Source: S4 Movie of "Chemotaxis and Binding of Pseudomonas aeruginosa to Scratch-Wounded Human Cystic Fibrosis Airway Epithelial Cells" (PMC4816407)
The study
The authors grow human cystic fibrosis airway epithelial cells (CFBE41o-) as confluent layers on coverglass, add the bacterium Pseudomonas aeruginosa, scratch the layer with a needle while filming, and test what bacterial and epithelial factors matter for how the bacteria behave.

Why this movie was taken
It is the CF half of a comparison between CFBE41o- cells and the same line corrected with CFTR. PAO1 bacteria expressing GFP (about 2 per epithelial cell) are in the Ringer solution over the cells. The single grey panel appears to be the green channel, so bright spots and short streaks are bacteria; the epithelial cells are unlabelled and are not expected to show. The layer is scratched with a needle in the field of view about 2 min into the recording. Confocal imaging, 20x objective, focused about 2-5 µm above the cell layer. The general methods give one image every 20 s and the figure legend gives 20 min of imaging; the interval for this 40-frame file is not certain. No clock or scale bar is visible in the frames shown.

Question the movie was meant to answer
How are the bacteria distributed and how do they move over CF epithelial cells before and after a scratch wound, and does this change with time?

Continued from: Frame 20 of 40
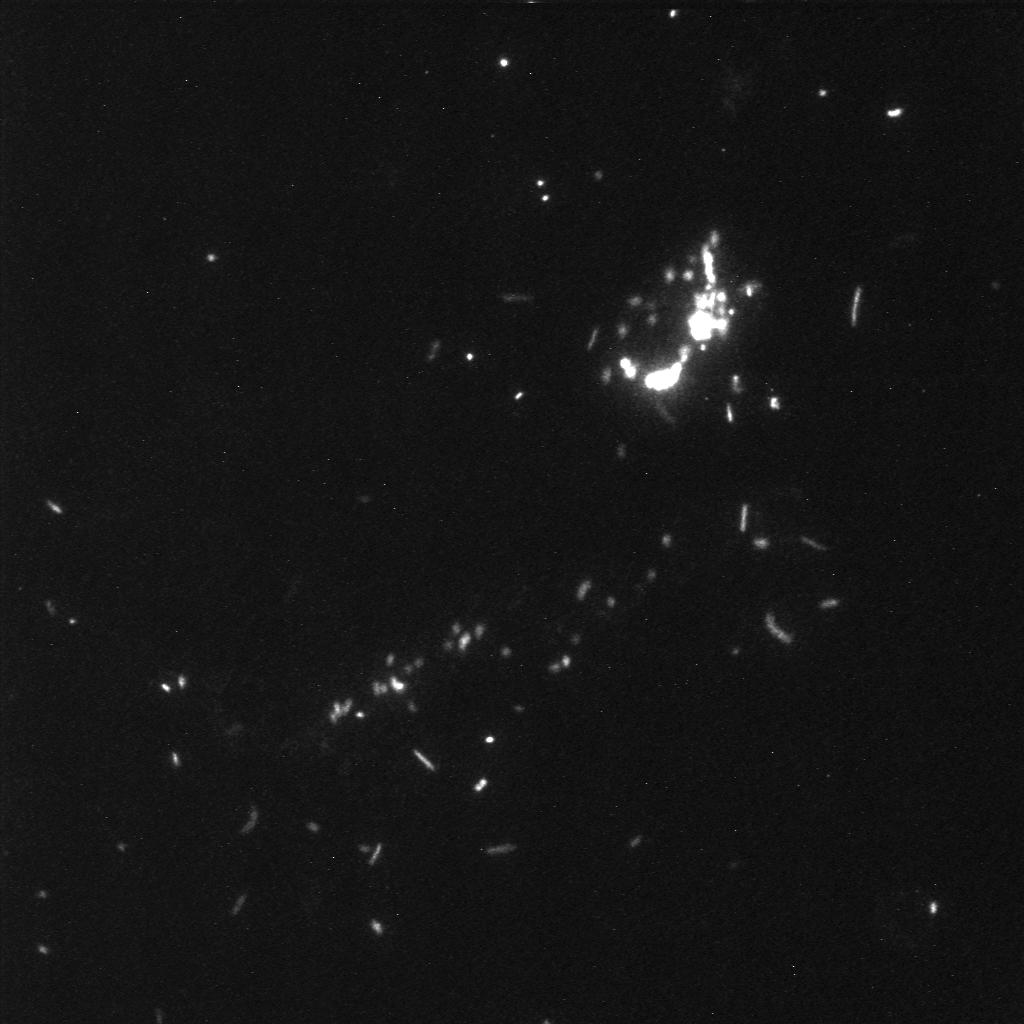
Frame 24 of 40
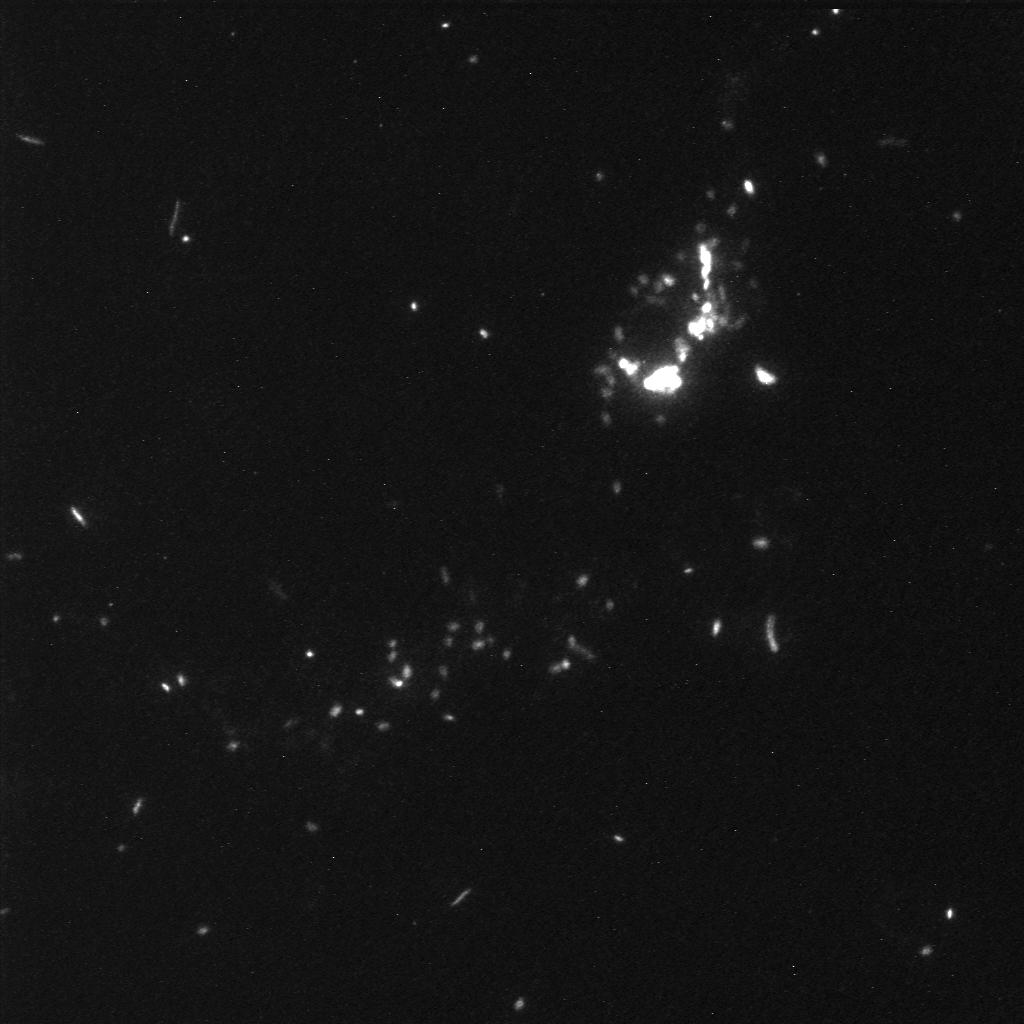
PAO1 are being held unequally around the ring. The lower aggregate keeps its site and compacts from an elongated strand into a thick mass, while the upper one loses its solid core. The upper bulb first spreads along the chain above it, then shrinks to a cluster of separate spots, so the two dense aggregates I described were not equally stable. Bacteria there may be loosening and leaving, or shifting along a moving debris strand or out of the slice. The chain briefly breaks into beads and re-forms as a dense row, which argues against my suggestion that its support was simply drawn taut.

Dim bacteria now collect just outside the ring's left rim, still leaving the interior dark. Along the lower arm, several bacteria, including a pair at its outer end, hold their sites without forming a core, which supports sparse attachment.

One streak below the ring stays put while changing tilt and curvature, so it is probably a tethered or elongated bacterium: not every streak is a swimmer. Fewer swimmers cross the area below the arm.

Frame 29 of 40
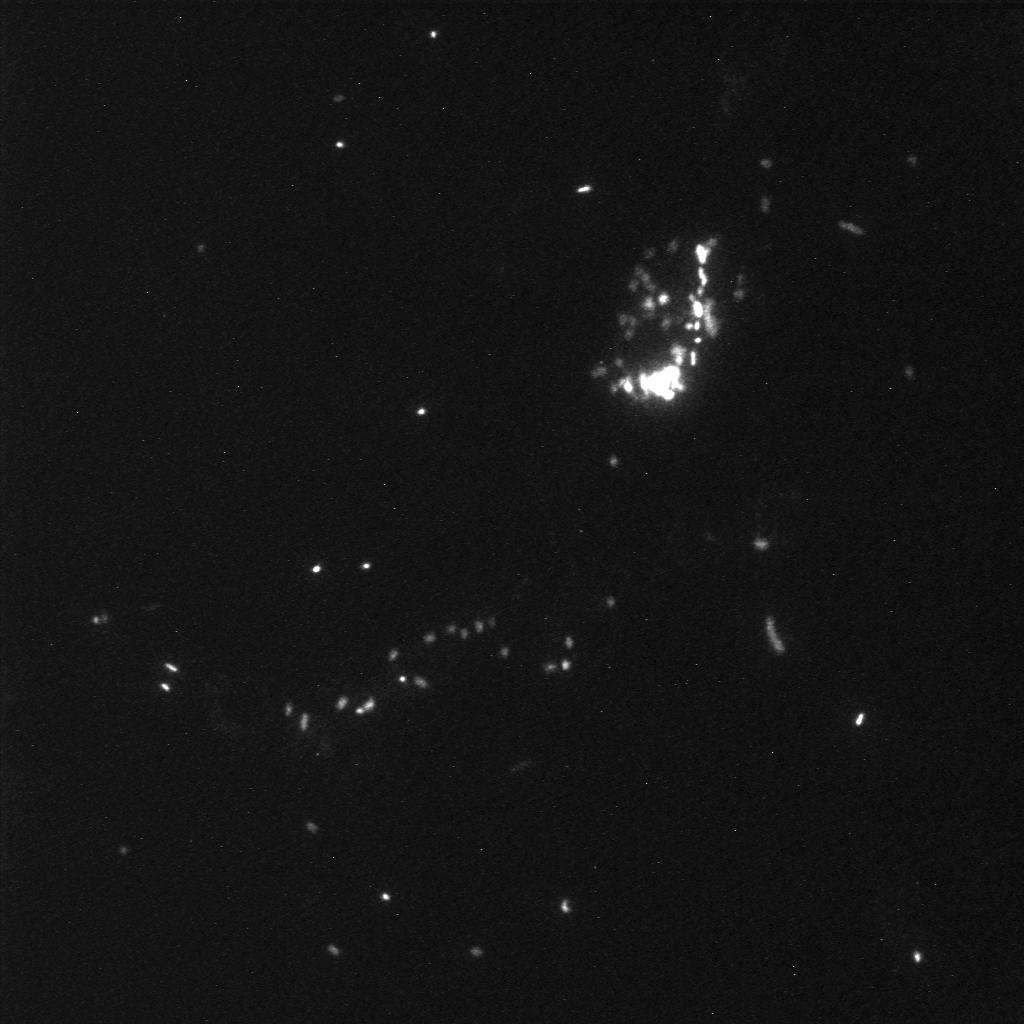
PAO1 are spreading their hold around the ring, while only the lower aggregate remains a stable core. That aggregate keeps its site but widens into a lobed mass with single bacteria along its edge, so it is loosening or recruiting at its border rather than compacting further. The upper cluster breaks into separate spots, and with the chain above it now forms a beaded line reaching almost to the lower mass. Bacteria probably redistribute along a membrane edge or debris strand. Dim bacteria fill the upper-left side, and several lie within the outline I described as empty, perhaps on top of the damaged cell or where its body has sunk or shrunk.

Along the lower arm, visitors drop away and leave a thin curved line of single bacteria. Many hold their sites, including a close pair near its inner end, so this is probably attachment along an edge of the damage. The tethered streak stays put and keeps changing shape. Swimmers are fewer across the surroundings, and long streaks are now rare, though the thin slice cannot show whether bacteria slowed or left.

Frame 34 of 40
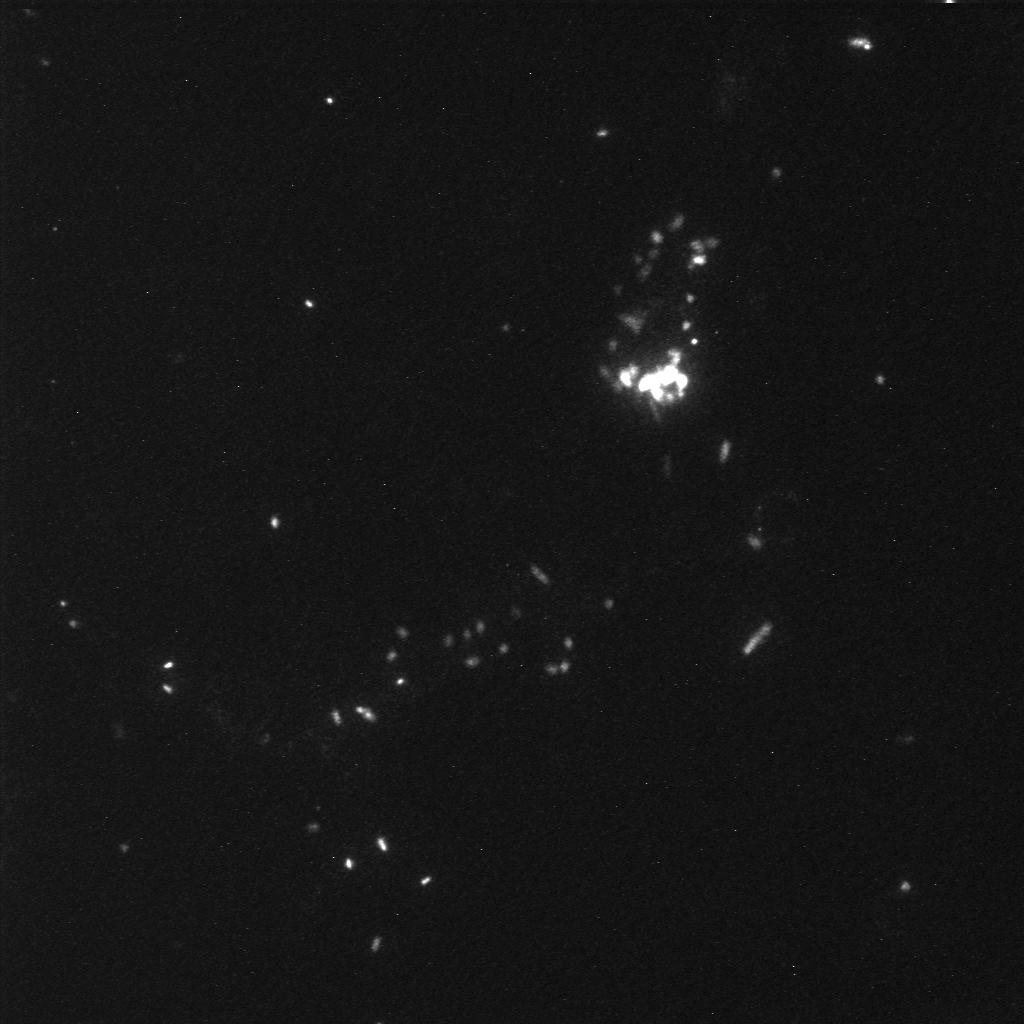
PAO1 are losing their looser hold around the ring while the lower aggregate keeps its site, so retention there seems to be strong and elsewhere reversible. The beaded line thins to a few single bacteria and a small upper group, and many of the dim bacteria inside the outline go. My reading that their hold was spreading around the ring therefore described a passing stage. Midway, loose bacteria appear beyond both ends of the ring and then mostly vanish, perhaps detaching and swimming out of the slice as the leaking attractant fades, although shifting debris could also carry them out of focus.

The aggregate is not rigid: small dark gaps open and close within it and a satellite clump strengthens on its left, so its members, or the membrane beneath, still rearrange.

Along the lower arm, the inner trio and outer pair hold their sites, supporting stable single-cell attachment, while the row between them loosens. The tethered streak swings to a new tilt without leaving. Swimmers remain sparse, with no second wave of recruitment.

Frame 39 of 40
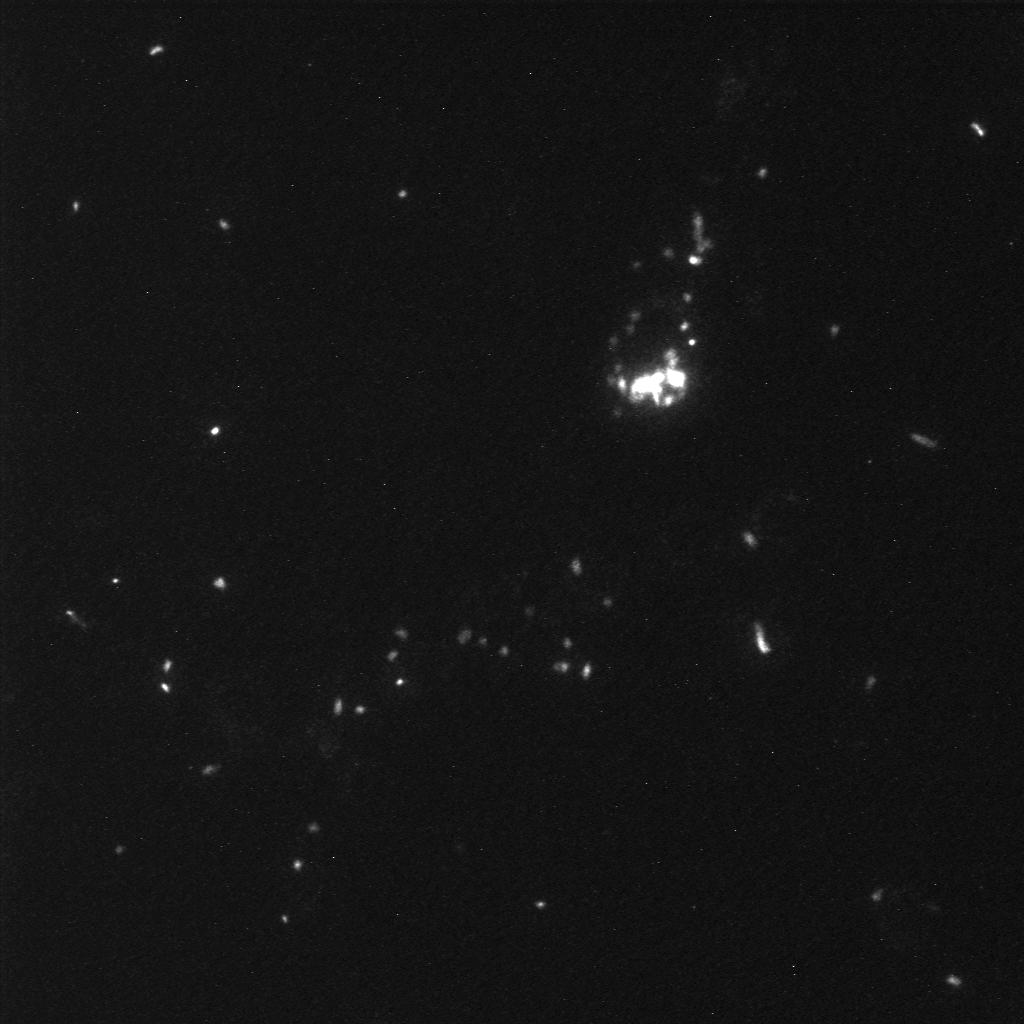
PAO1 have settled into a late state of one persistent aggregate, scattered attached cells and few active swimmers. The lower aggregate keeps its site while its lobes rearrange, so the mass is held even though its members or the membrane beneath still shift. The satellite on its left, which I said was strengthening, bridges to it, separates and then shrinks, so it was loosely held.

Three beads and a bright spot along the ring's outer side hold their sites, as do the outer pair and several cells along the lower arm, where one newcomer has stayed for three frames. The tethered streak re-tilts every frame without leaving.

At least four compact bacteria in the surroundings shift slowly in one shared direction while attached cells stay put. They are probably carried by fluid, so I was too quick to count such spots as swimmers. Reduced motility is possible, but fast swimmers may simply have left the slice.

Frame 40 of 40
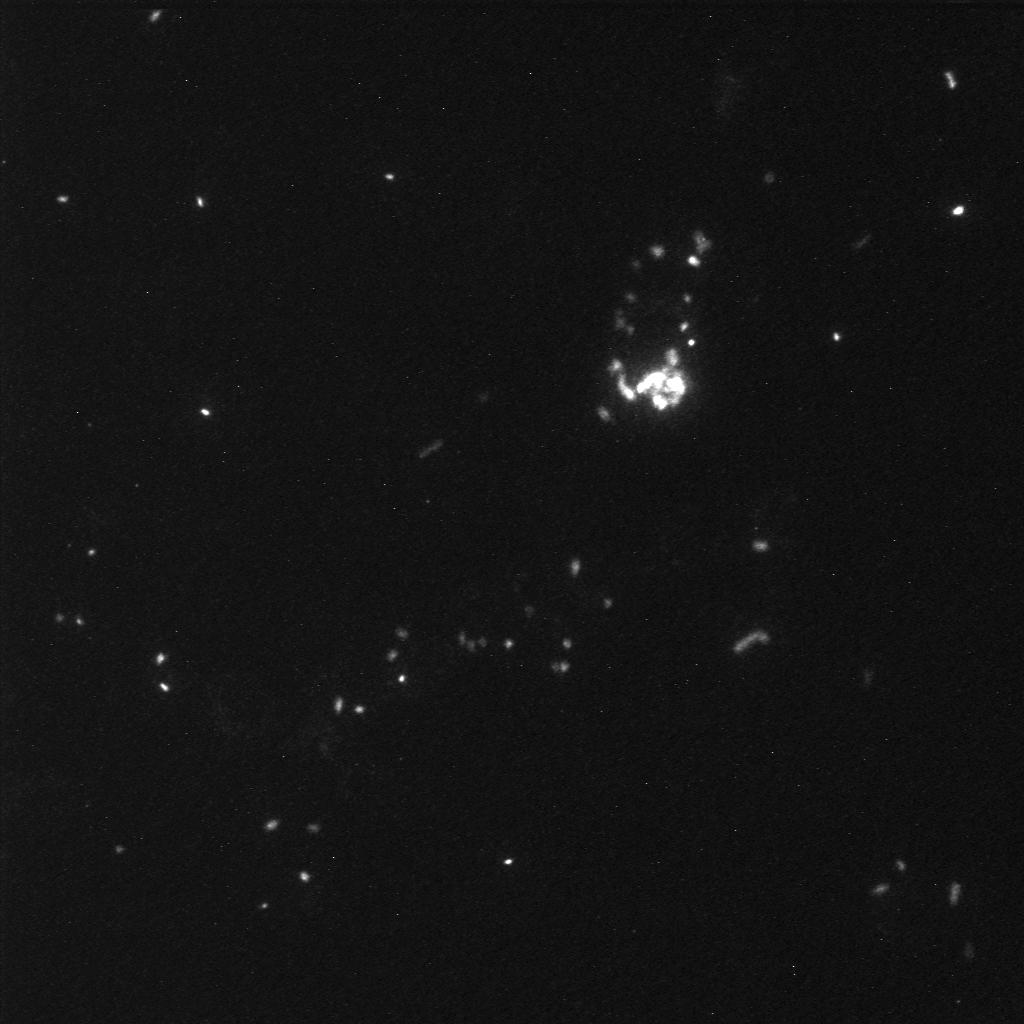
PAO1 end the recording still held on a few sites of the damaged layer, though the main aggregate keeps changing shape. Its left lobe draws in and the mass becomes rounder, while the satellite I described as shrinking is again a bright, curved strand, with single bacteria above and below it. That satellite is therefore better read as a shifting group, retained nearby by bacterial contacts or flexible debris, than as one being lost.

The beads and bright spot outside the ring and most cells along the lower arm keep their sites, so attachment is stable there. The tethered streak pivots again. Compact bacteria in the surroundings mostly continue shifting the same way, by unequal distances, supporting fluid drift, perhaps at different heights.

Across the movie, dispersed swimmers became a band along the probable wound, then a focal aggregate with sparse attached cells. Early chemotaxis followed by selective adhesion fits best, but this CF recording alone cannot show whether CFTR matters.

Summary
GFP-expressing PAO1 swim in the fluid over an unlabelled CF epithelium, and wounding probably gives them local attractants and newly exposed surfaces to hold. No clock is shown, so the times below span 20 to 31 s per frame.

Before any bacterial response (frames 1-5, to about 1.3-2 min), a few dozen bacteria lie dispersed, many of them swimming. At frame 4 (1-1.5 min) the layer's faint structures are abruptly replaced by new ones, probably by the needle. Numbers climb from frame 6, swimmers crowd a curved band by frame 8, and about ten times the starting number are visible at frame 9 (2.7-4.1 min). Total numbers then fall to about a third of that by frame 14, while bacteria build up along the rim of a ring-shaped structure, probably a damaged cell, faster than division could explain. By frame 20 (6.3-10 min) they form two dense aggregates there, while the lower arm keeps only scattered cells. The upper aggregate later disperses. At the end (13-20 min), one remodelling aggregate and sparse attached bacteria remain, with few obvious swimmers. Attraction followed by selective adhesion fits best.

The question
The movie answers it largely. Over the CF layer, PAO1 begin dispersed, swimming in varied directions. Two to three frames after the probable scratch they become numerous and uneven (frames 6-7), then concentrate along a band (frames 8-9) two to three times as crowded as its surroundings. Movement changes too: at first almost no bacterium on the lower arm keeps its site between frames, but late in the movie most of the dozen left there do. At the ring, some stay from frames 8-10 on, and aggregates form by frame 20.

The wound edge cannot be seen, and widely spaced frames of a thin slice cannot follow individual paths. Companion recordings help. Where the cells are visible, the needle clears a swath and bacteria then mass over it and along its margin. Over CFTR-corrected cells, numbers also rise about eightfold to tenfold and fall back, so this swarming does not need the CFTR defect; one movie of each cannot show whether its strength differs. A chemotaxis mutant shows no comparable rise at a wound, which favours chemotaxis over mixing or a focus shift.

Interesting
1. Bacteria aggregate at the ring but stay mostly single along the lower arm (frames 13-40), and the ring's interior stays largely empty early on. One damaged cell may expose especially adhesive membrane, matrix or DNA; on other epithelia, P. aeruginosa aggregates on dead cells (PMC5158079). The difference is clear, the cause a guess. Membrane and dead-cell dyes, matrix staining, DNase and adhesin mutants would test it.

2. The two aggregates had different fates: the upper one, the larger at frame 20, broke up afterwards, while the lower one held its site and kept changing shape. Bacteria may pull on each other with pili, or ride on membrane that moves beneath them. I am confident of the remodelling but not of its source. In a companion recording, a pilus-lacking PAK strain still swarms and clusters at one site, so pili are not essential for clustering, at least in that strain. Comparing the motion within such clusters, with labelled membrane and faster imaging, would separate these.

3. Swimmers become scarce late, and some compact bacteria drift together (frames 36-40). The attractant may have run out, motility may have fallen, or swimmers may have left the slice. Attached bacteria keep their brightness, so bleaching does not explain the decline, but its cause is uncertain. Fast z-stacks, tracking and a second scratch would help.

